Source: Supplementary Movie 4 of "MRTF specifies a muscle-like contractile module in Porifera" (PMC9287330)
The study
The authors grow small, transparent freshwater sponges (Ephydatia muelleri) from gemmules in dishes, film them, and use drugs to test how movements of their body and water canals are controlled at the cellular level. Earlier work linked nitric oxide (NO) released by ciliated sensory cells to the start of contractions.

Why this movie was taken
A drug added to the whole dish could act through the sensory cells or further downstream. The sponge was treated with L-NAME, which blocks NO synthase (20 µM in the figure legend, 50 µg/mL in the methods), then given thapsigargin (1 nM), a SERCA pump inhibitor used to raise cytoplasmic calcium. In the matching figure the same sponge had first been challenged with Sumi ink. Single greyscale transmitted-light view, with no fluorescent marker. The printed clock runs from 00:00 to 60:00 (min:s), about 20 s per frame. The methods describe adding drugs after 5 min of imaging; whether that applies here is not stated. No scale bar is visible.

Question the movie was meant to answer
When NO synthesis is blocked, does thapsigargin change the sponge's body or canals, and if so when and where?

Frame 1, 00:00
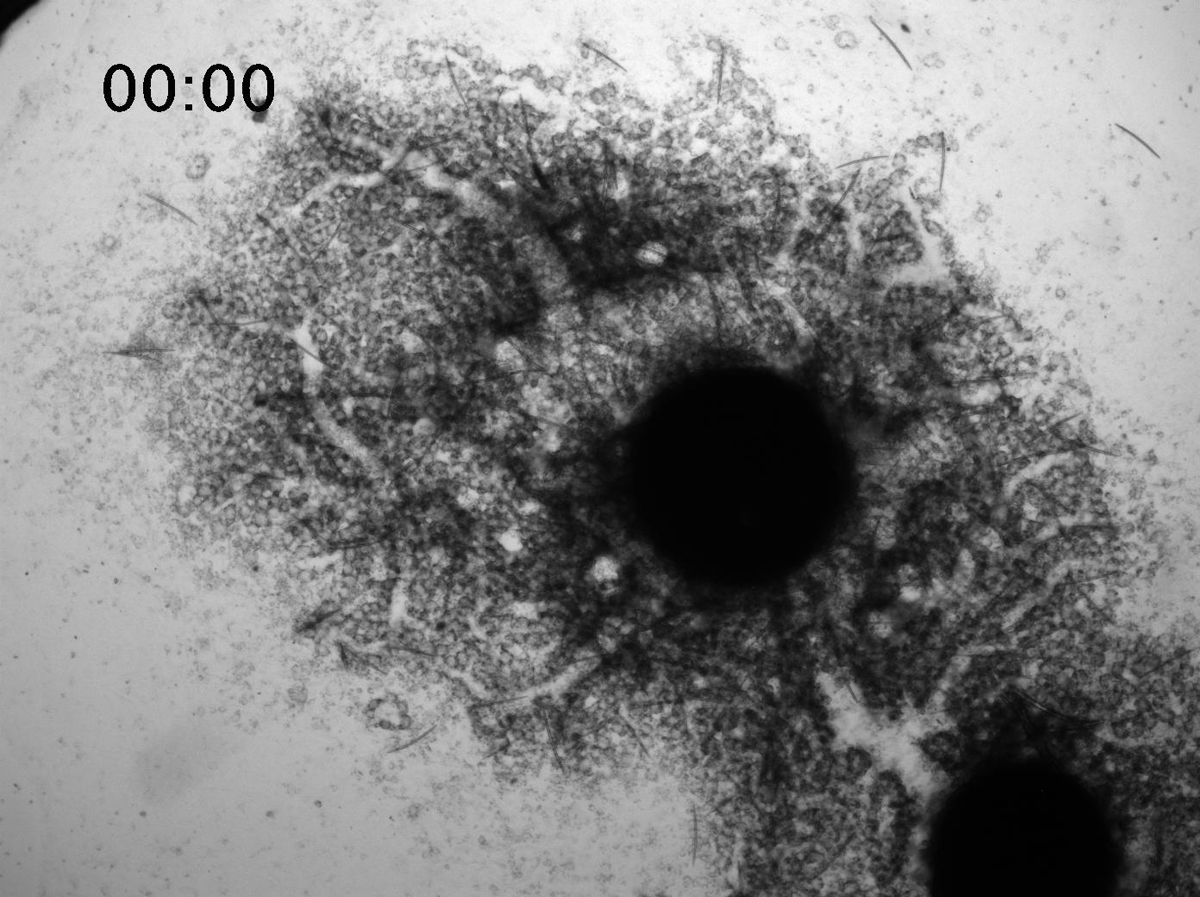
This is a young Ephydatia muelleri still gathered around the gemmules it hatched from: two opaque spheres, most likely the gemmules or their husks, sit in a thin sheet of tissue crossed by needle-like silica spicules. The small rings packing the sheet are probably choanocyte chambers, whose beating flagella drive water in through ostia, across the chambers and out along excurrent canals to an osculum. The pale branching channels that merge and widen inward are probably those excurrent canals, showing pale because water-filled lumens scatter less light than the cells around them. I cannot identify an osculum here.

Sponges have no nerves or muscle. In earlier work, ciliated sensory cells in the osculum were linked to NO release that starts contractions, and contractile pinacocytes, the flat epithelial cells covering the body and lining the canals, are thought to do the squeezing. L-NAME should silence the NO step. Thapsigargin stops SERCA from refilling the endoplasmic reticulum, so calcium leaks into the cytoplasm; if contractile cells respond to that directly, they could act without NO.

For now, several canals are open, the larger ones several chambers wide, and chambers crowd between them, so the system is not fully contracted. One frame cannot show whether it is at rest, pumping, or already exposed to thapsigargin.

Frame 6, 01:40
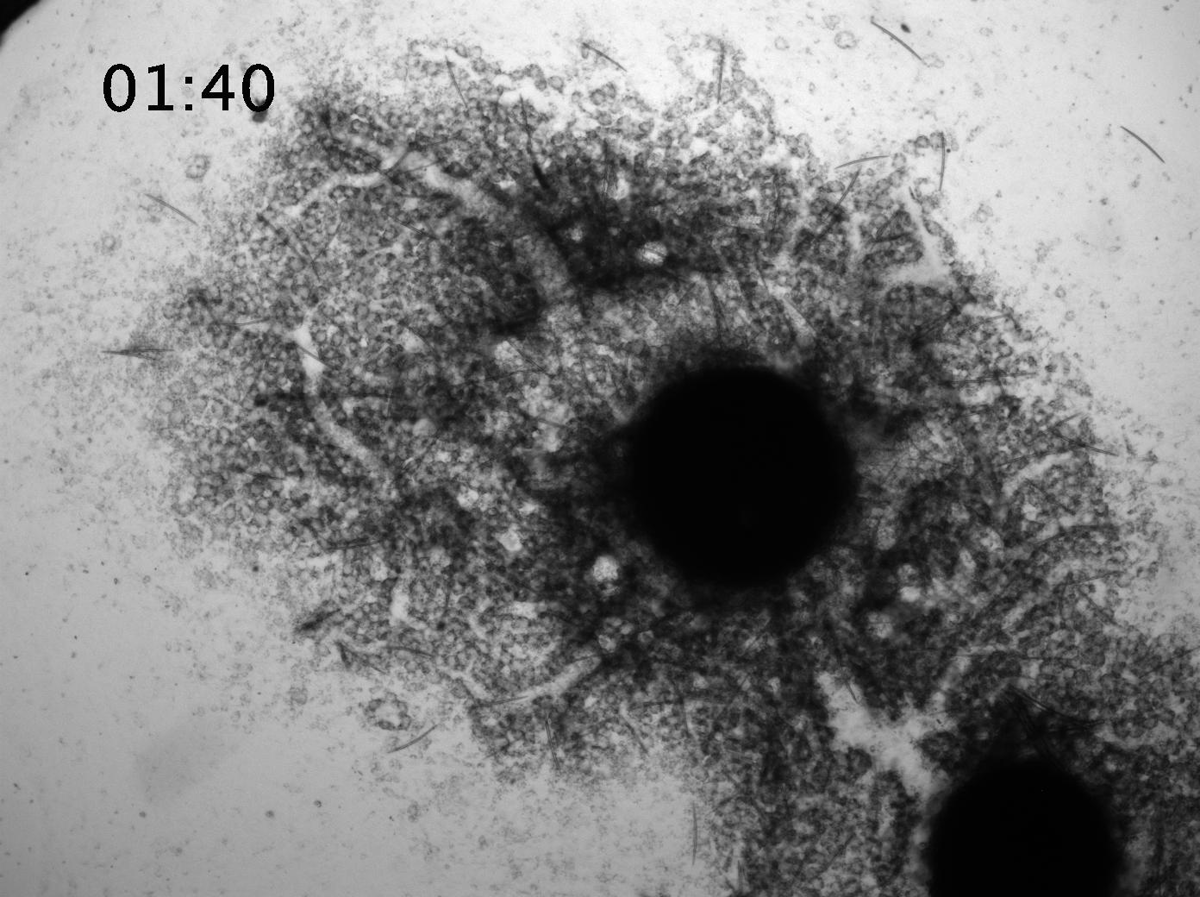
The sponge holds its canal system steady over these 100 seconds. The long curved canal, the narrower canal on the outer flank and the wide branched one beside the second gemmule keep their courses and widths, and the chambers between them stay equally crowded and equally sharp. The tissue margin has neither pulled in nor spread. The pinacocytes lining the canals are therefore making no net squeeze or release, although they probably keep enough tension to hold the lumens at a set width.

This stillness gives a useful baseline, but does not show what the drugs do: thapsigargin may not be in the dish yet, or calcium may not have risen enough for the pinacocytes to respond. Nor can it show that L-NAME is working, because an untreated sponge can also rest between contractions. Flagellar pumping is too fast to follow at this frame rate, so water may still be flowing.

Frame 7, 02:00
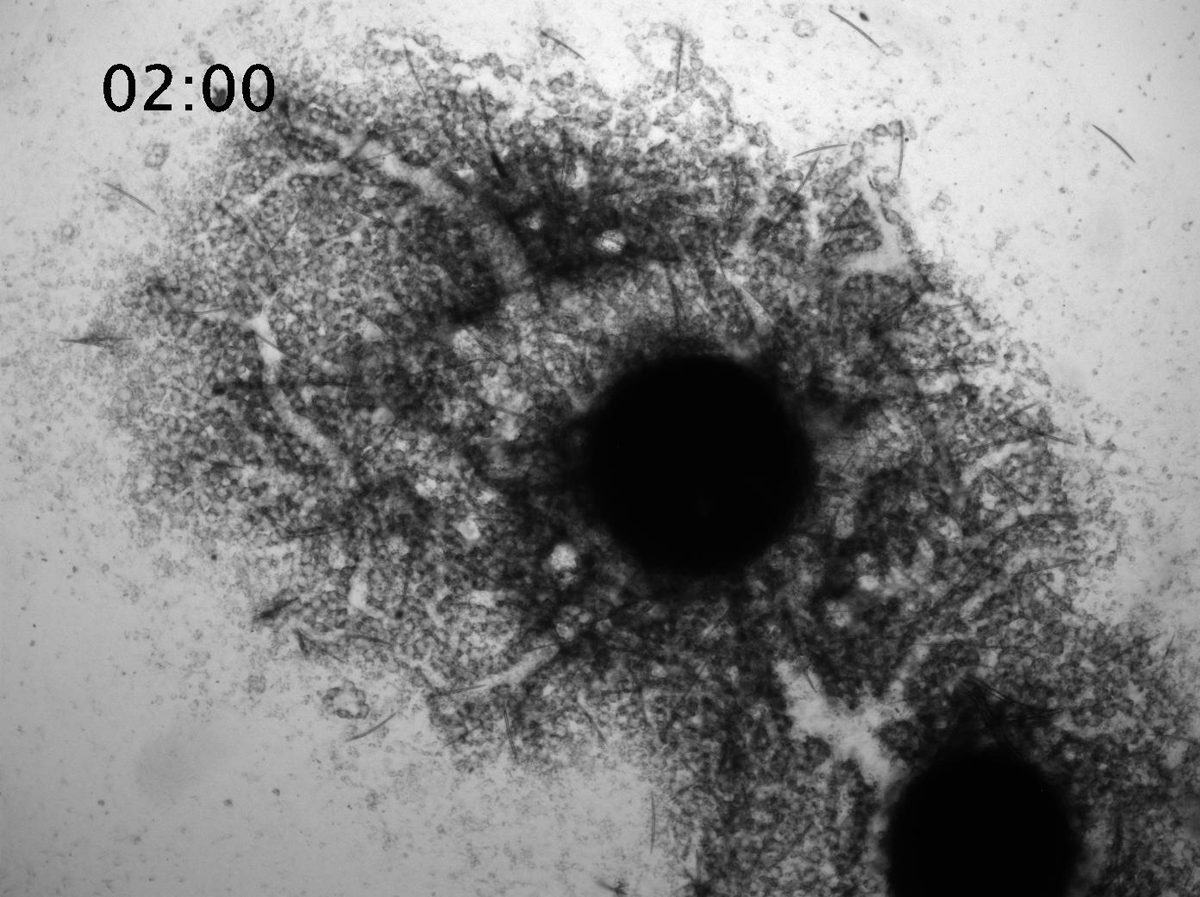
The sponge keeps its canals open and its tissue spread through this interval, so the pinacocytes have still made no visible net contraction. The whole animal is displaced, but gemmules, chambers, canals and embedded spicules move together by the same amount, and so do most loose spicules lying beyond the margin. That means the dish moved under the microscope; tissue pulling itself along would have changed the spacing between these structures. Measured against the gemmules, the long curved canal, the flank canal and the wide branched canal keep their courses and widths, and the chambers between them are no more tightly packed.

The jolt could come from someone handling the dish, perhaps to add thapsigargin, but the frames do not show an addition, so the time of exposure remains unknown. If the drug did go in here, the lack of an immediate squeeze would be unsurprising: it must first diffuse into the tissue and block SERCA before leaking stores can raise cytoplasmic calcium.

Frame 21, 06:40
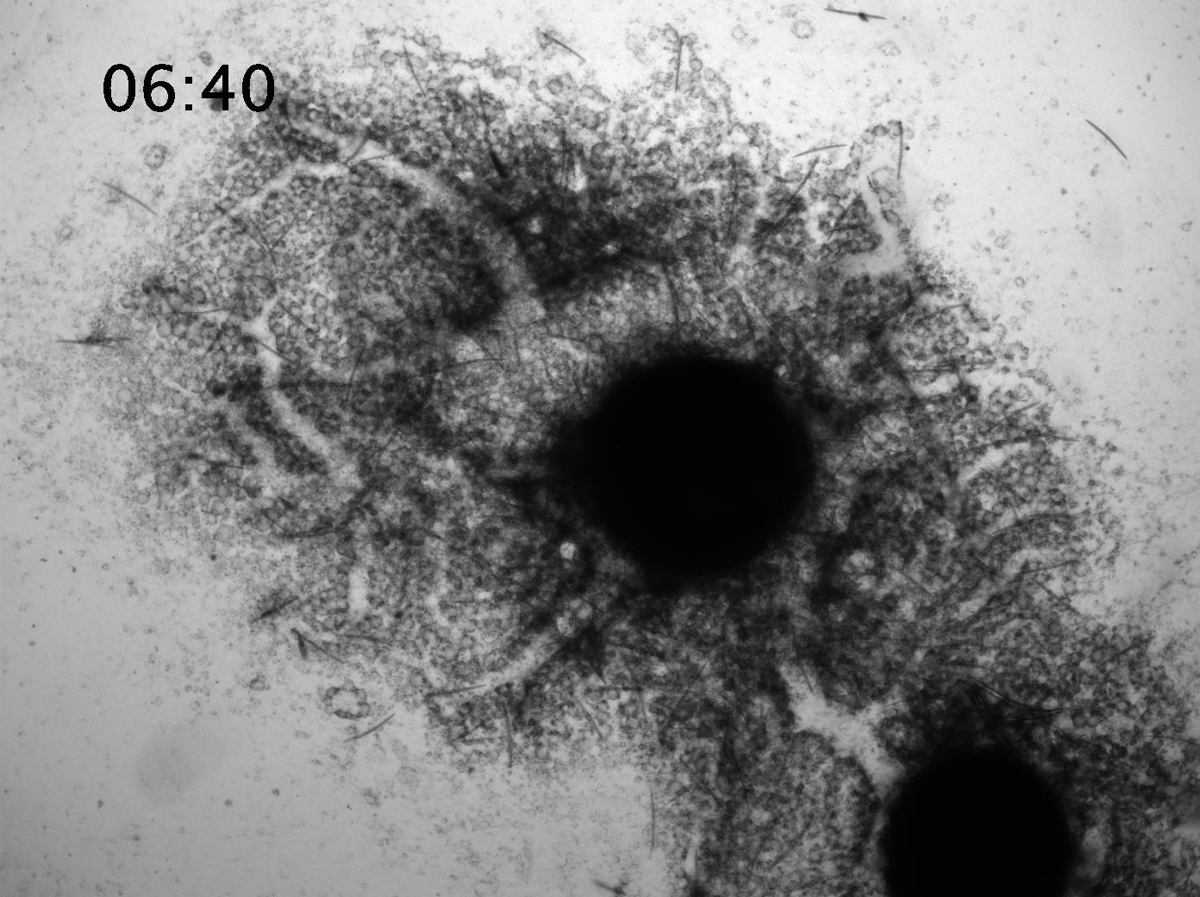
The sponge has left its resting state, and its pinacocytes are now redistributing water between compartments. Small pale openings around the first gemmule start shrinking at about 04:00 to 04:20, and by 06:40 roughly two-thirds have lost more than half their area and about a third are nearly closed. The canal beside the second gemmule narrows and its side branch largely disappears, and from about 05:00 chamber outlines begin to blur. Over the same period the flank canal becomes about a quarter wider along its middle, a neighbouring channel appears outside it, and the long curved canal can be followed further inward. At the outer margin, a faint translucent lobe, possibly the osculum or thin outer epithelium, emerges between about 02:20 and 04:00, holds, and starts to withdraw after 06:20.

Such opposite changes argue against a simple focus shift. Known *Ephydatia* contractions begin with an inflation phase, when excurrent canals fill as incurrent spaces are thought to shrink (PMC11883242); this pattern fits that, although I cannot assign each opening to a side. If thapsigargin is already present, rising cytoplasmic calcium could be activating actomyosin downstream of the NO step. A spontaneous contraction remains possible, since neither drug exposure nor calcium is visible.

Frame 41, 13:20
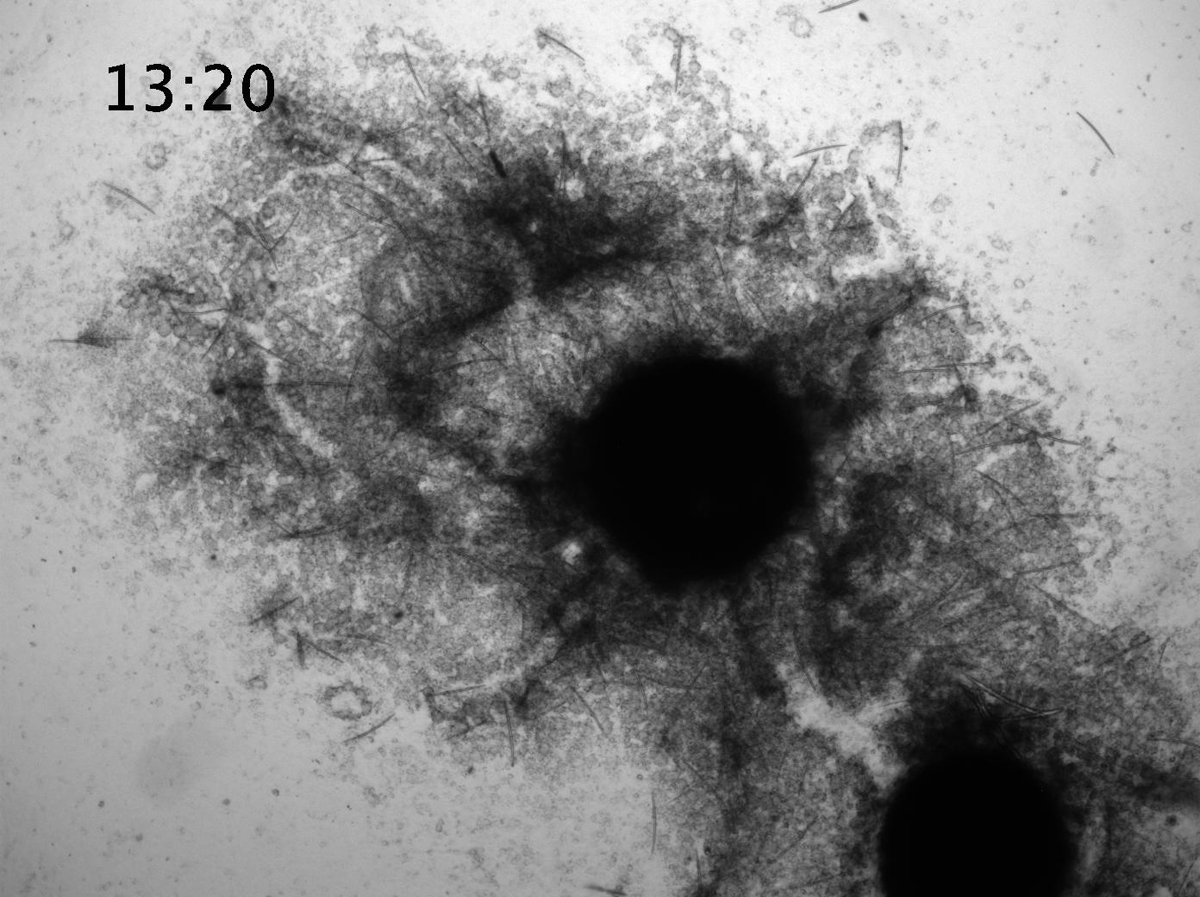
The sponge has moved from redistributing water into a broad contraction, probably because its pinacocytes are now squeezing the excurrent canals that filled earlier. Chamber outlines blur into a finer texture fastest up to about 08:20 and stop changing by 10:00, while dense tissue gathers around the first gemmule, including a sharp-edged band reaching toward the margin. The long curved canal narrows from its inner end from about 07:20 while its outer stretch still swells until about 09:00; that too then narrows, and the middle is nearly lost by 13:20. The flank canal thins and the small channels near the opposite margin fade. The faint lobe at the margin withdraws and is gone by about 10:00. Sponge contractions described elsewhere include contraction of the osculum (PMC3890488), which this would fit if the lobe is one.

The contraction is uneven. The canal between the gemmules stays open, and its side branch reopens by about 10:00, perhaps filled by displaced water. The outer margin barely retreats, so the tissue is probably compacting and folding inside an attached footprint.

If both drugs are present and L-NAME is effective, calcium is probably driving actomyosin without new NO. Spontaneous contraction remains possible, although this same sponge showed no comparable compaction in the companion hour-long movie under L-NAME with ink.

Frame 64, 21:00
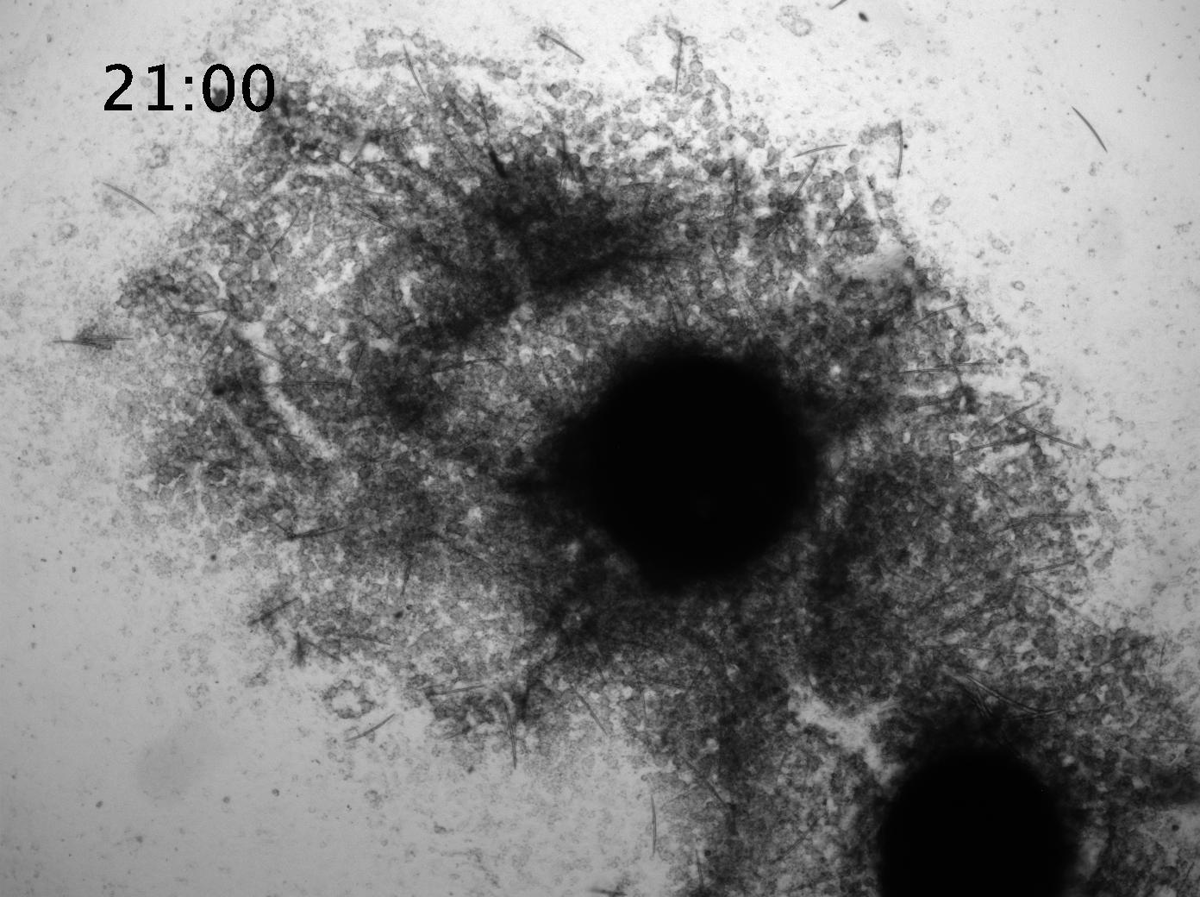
The sponge is passing from its contraction into an uneven, partial relaxation: the tissue between canals is loosening and one large canal, on the flank, is already refilling. From about 15:00 the fine, smeared texture begins to break up into separate choanocyte chambers with pale gaps between them, first clear around the first gemmule and toward the nearby margin, then across most of the sheet by 21:00. The dense band reaching that margin loses its sharp edge. Pinacocytes there are probably releasing tension, letting water back into the spaces around the chambers. Many fine spicules blur as the chambers sharpen, so a shift in focus or tissue height may exaggerate the change.

The flank canal widens again, most at its outer end, and a faint channel reappears outside it. The long curved canal does not return, the canal between the gemmules narrows by about a fifth, and the core remains dense. The margin holds. Canals in one sheet are thus in different phases, which could reflect local pinacocyte tone or water shifting between compartments.

If thapsigargin is present, blocked SERCA has not locked the whole tissue in contraction; calcium could still be pumped out across the plasma membrane. The frames do not show calcium or flow.

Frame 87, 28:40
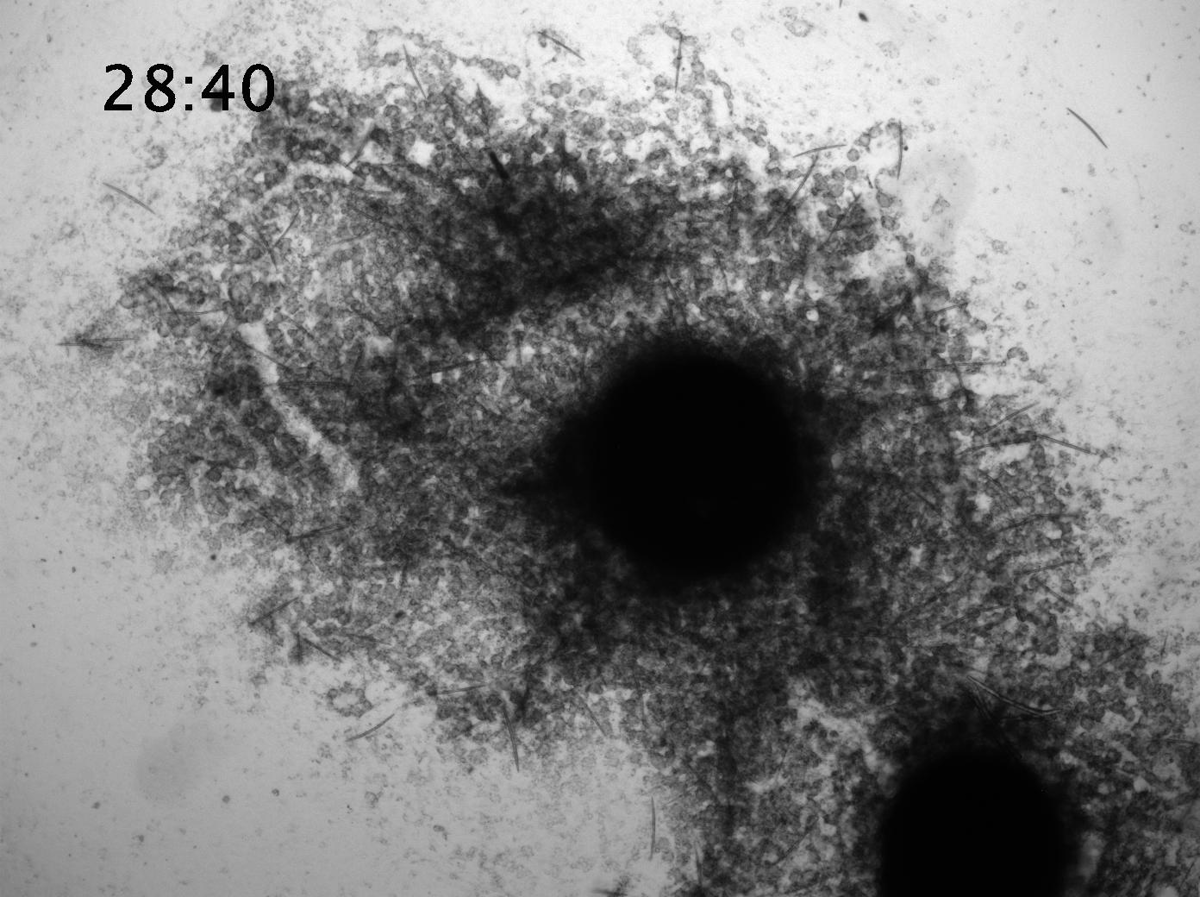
The sponge continues its partial relaxation, with pinacocytes probably easing tension and letting water back between the chambers. Around the first gemmule individual chambers separate more clearly, but the tissue facing the second gemmule does not become paler, so the core has loosened more than thinned. The flank canal lengthens inward and a branching canal near the outer margin becomes clearer, while the canal between the gemmules shrinks to about half its starting width and the long curved canal stays closed. Recovery is therefore regional.

Beside the first gemmule, a translucent lobe emerges from the margin at about 21:20 and keeps growing until about 27:40, reaching well beyond the chambers and becoming larger than the one seen early in the movie. From about 28:00 it begins to draw back. This is possibly the osculum, or thin outer epithelium, filling with water and then contracting or tilting; no opening is visible to settle it. A dark fold of tissue gathers at its base.

If both drugs are present, relaxation can proceed despite SERCA block, perhaps because the 1 nM dose blocks it only partly or calcium leaves across the plasma membrane.

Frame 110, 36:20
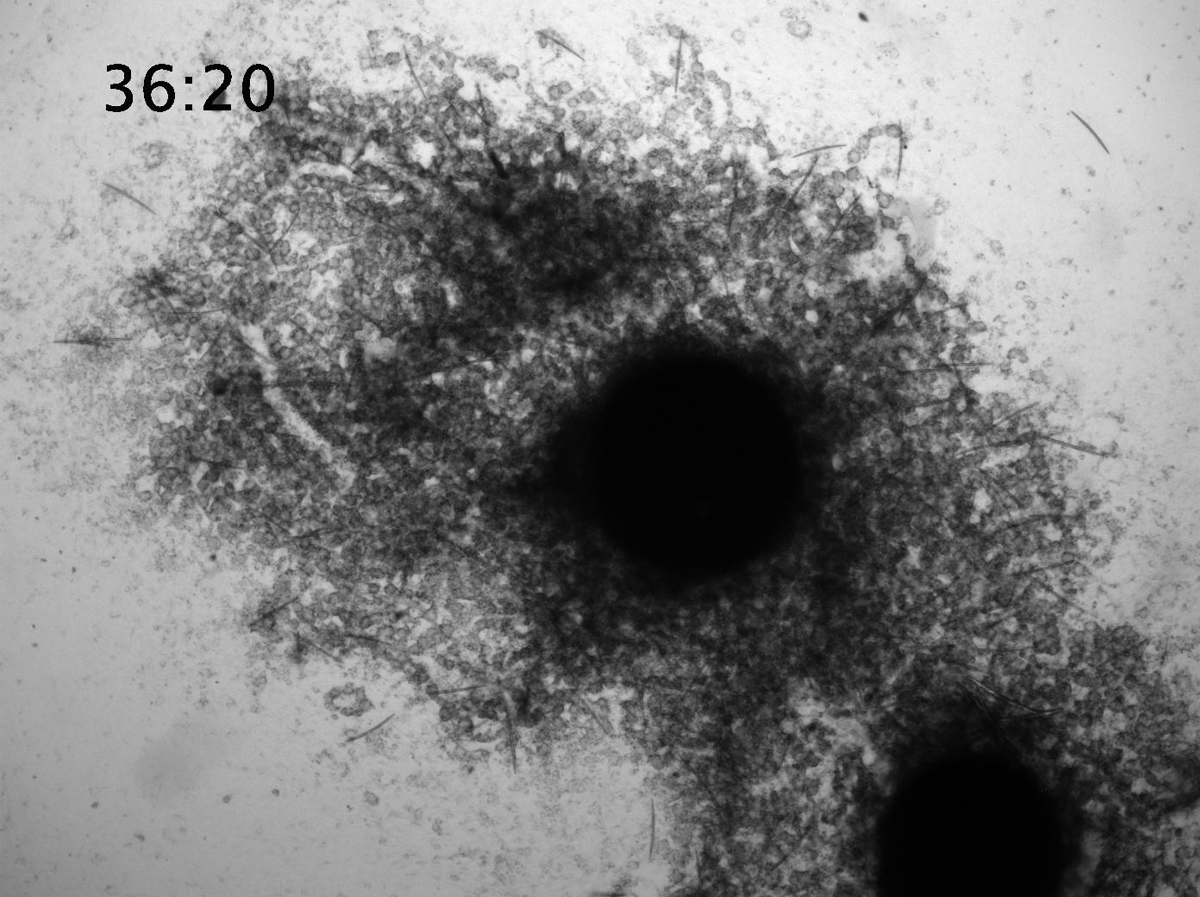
The sponge keeps recovering slowly, with water apparently returning to the spaces between chambers while the flank canal narrows. Chambers and small pale gaps become easier to tell apart around the first gemmule, and the flank canal thins gradually by about a sixth. If the gaps are incurrent spaces and the flank canal is excurrent, this is the reverse of the earlier inflation: pinacocytes around the gaps relax as the overfilled canal drains back toward its starting width. Renewed squeezing of that canal is also possible, but the rest of the tissue is not compacting.

The translucent lobe at the margin collapses to about half its area within roughly a minute of 28:40, then shrinks slowly until about 36:00, and a clear space widens at its base. That first step is quick beside the canal changes, as a contracting osculum or a flap tilting over could be. Water may be collecting beneath it; no opening is visible.

The long curved canal stays closed, the canal between the gemmules stays near its narrowest, and the core stays dense, so recovery is incomplete. If thapsigargin is present, its effect is not a sustained whole-body contraction.

